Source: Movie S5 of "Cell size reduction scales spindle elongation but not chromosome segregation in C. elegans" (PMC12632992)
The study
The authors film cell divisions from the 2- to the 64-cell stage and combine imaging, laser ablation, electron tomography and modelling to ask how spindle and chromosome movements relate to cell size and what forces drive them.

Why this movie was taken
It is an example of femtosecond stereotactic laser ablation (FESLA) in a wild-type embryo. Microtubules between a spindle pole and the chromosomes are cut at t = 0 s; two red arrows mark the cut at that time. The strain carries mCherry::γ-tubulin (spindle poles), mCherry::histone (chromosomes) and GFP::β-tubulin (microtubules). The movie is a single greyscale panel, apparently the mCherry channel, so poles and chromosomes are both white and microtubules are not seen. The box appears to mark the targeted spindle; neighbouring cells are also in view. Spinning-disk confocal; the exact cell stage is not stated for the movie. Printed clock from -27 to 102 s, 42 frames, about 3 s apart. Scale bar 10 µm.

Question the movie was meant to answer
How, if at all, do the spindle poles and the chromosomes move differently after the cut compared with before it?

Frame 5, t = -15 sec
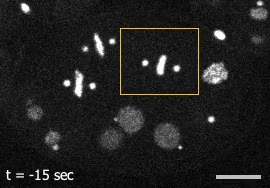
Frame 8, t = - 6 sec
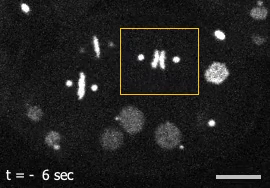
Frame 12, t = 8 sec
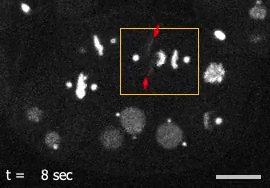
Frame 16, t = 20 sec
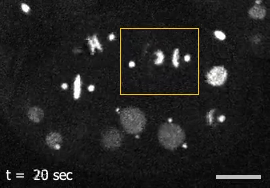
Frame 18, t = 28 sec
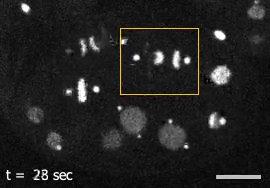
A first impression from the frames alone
After the cut, both sister plates and the intact pole translate together as one rigid unit. Seen: from 0 to 8 s the severed plate, its sister and the intact pole all shift about 1 µm the same way, away from the freed pole. Sister spacing stays near 3 µm until 11 s and the intact gap stays 2.7-3.0 µm. So a plate that has lost its pole is dragged backward by its sister instead of simply stopping. Inference: the link between sisters carries tension in early anaphase, acting as a tether, and the intact pole tows two plates through it. A midzone that only pushed would have widened the sisters. Known from other work: in the one-cell embryo the midzone acts mainly as a restraint (PMC12621997). This movie suggests the same in smaller cells. Local laser damage or cytoplasmic recoil could contribute.

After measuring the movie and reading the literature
Cut spindle: chromosomes shift together, separation briefly pauses
In the one laser-cut spindle filmed, both chromosome sets moved about 1.2 µm together away from the freed pole and stopped separating for about ten seconds, as expected if a stretched link still joins them, although the cause was not tested in this movie.

Three tests of cause are missing: a cut beside the spindle, a simultaneous midzone cut and replicate movies. What follows is one cut spindle, and its mechanism is inference.

What is seen. When one pole was cut from its chromosomes early in anaphase, the freed pole moved 1.27 µm outwards by 8 s. The severed plate and its sister moved 1.20 and 1.19 µm the other way; the intact pole moved 0.79 µm with them. Ten segmentation settings agree, and fiducials exclude drift. The first reader's observation holds, except that the plates close on the intact pole, as in an uncut neighbour.

Sister spacing stayed near 2.95 µm for 8 s and was 3.03 µm at 11 s, before rising to 5.9 µm. Neither of 2 uncut anaphase spindles in the movie paused: at similar spacing they widened 0.9-1.0 µm in 8-9 s, and none of 16 overlapping windows gained less than 0.24 µm.

What is inferred. A midzone that still bears load would pull the severed plate along with its sister and bow its centre inwards, as seen. But the shift had begun before the cut, and the intact pole slowed rather than sped up. A metaphase neighbour wandered over 1 µm in similar time, although it moved at most 0.31 µm once in anaphase. Towing by the intact pole is thus not shown. Laser recoil remains possible.

What was known. The source paper's supplement reports the midzone cut, in other cells: sister plates spring apart at the 2- to 16+-cell stages. Midzone tension was also established in the zygote (PMC4557309; PMC12621997). The tether idea is not new.

What is left. I found neither the joint shift nor the pause mentioned in the source or in the published version's ablation section; both say segregation was unaffected. Yet Fig. 3e, the 3D trace of this spindle, has a flat stretch with a small dip. In Table S6 separation slows more after pole-side cuts than in controls in 5 of 5 stages, one of them with a single cut spindle. The difference is significant at 16 cells and beyond only if the errors are standard deviations (p = 0.006 and 0.0005), which the supplement does not state.

None of the 4 other movies contains a cut. Conclusion: a real, modest effect in one spindle, most likely release of one pole's pull on a tensed midzone. A reanalysis of the authors' traces at matched spacing would show whether the pause is general.

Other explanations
1. Continuing whole-spindle movement (about 20% as main cause of the shift). For: same direction and speed in the 3 s before the cut; a metaphase neighbour moves over 1 µm in 8-9 s. Against: the uncut anaphase neighbour moves at most 0.31 µm; does not explain the pause; the freed pole goes the opposite way.
2. Laser damage or cytoplasmic recoil (about 15%). For: most of the shift falls in the 5 s that contain the exposure; the scar lies near the plate. Against: both plates move equally and go on from 5 to 8 s; the far nucleus moves the other way. Untested: no sham cut.
3. Tilt or focus shortening the spacing. Against: the authors' 3D trace of this spindle shows the same flat stretch with a small dip near 8 s (Fig. 3e).
4. Embryo or stage drift: rejected by fiducials.
5. Normal slowing of anaphase. Against: 0 of 2 neighbours pause at this spacing, and the cut spindle resumes.
6. Threshold or shape change of the bowed plate. Against: ten segmentation settings agree.

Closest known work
Nearest: PMC12632992 (source, opened). Same spindle; distances only; says chromosomes unaffected; its midzone cuts show tension.
PMC13448692 (published version, Nat Commun 2026; ablation section opened). Same wording; no joint shift or pause in what I read; its supplement was not opened.
PMC4557309 (passages opened). States that the C. elegans central spindle is under tension from cortical pulling; zygote, genetics.
PMC12621997 (passages opened). Zygote midzone cut or SPD-1 loss speeds pole separation; the central spindle resists cortical pulling; no pole-side cut in the passages read.
PMC5684144 (listing only): oocyte segregation by pushing.
The one-cell ablation paper cited as ref. 12 was not found by search and not checked.
Left as new: the joint shift of both plates after a pole-side cut, and the explicit statement of a pause, in 1 of 1 spindle.

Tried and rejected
Drift. Rigid motion of all three bodies: plates outrun the intact pole by 0.4 µm, which an uncut neighbour also does. Intact pole speeding up after the cut: it slows. Threshold artefact: ten settings agree. Repeat in other movies: none of 4 has a cut. Exponential extrapolated back from 17 s gave 2.13, 2.51, 2.73, 2.93 µm at 0, 5, 8, 11 s, below the measured values, so it is not a valid control.

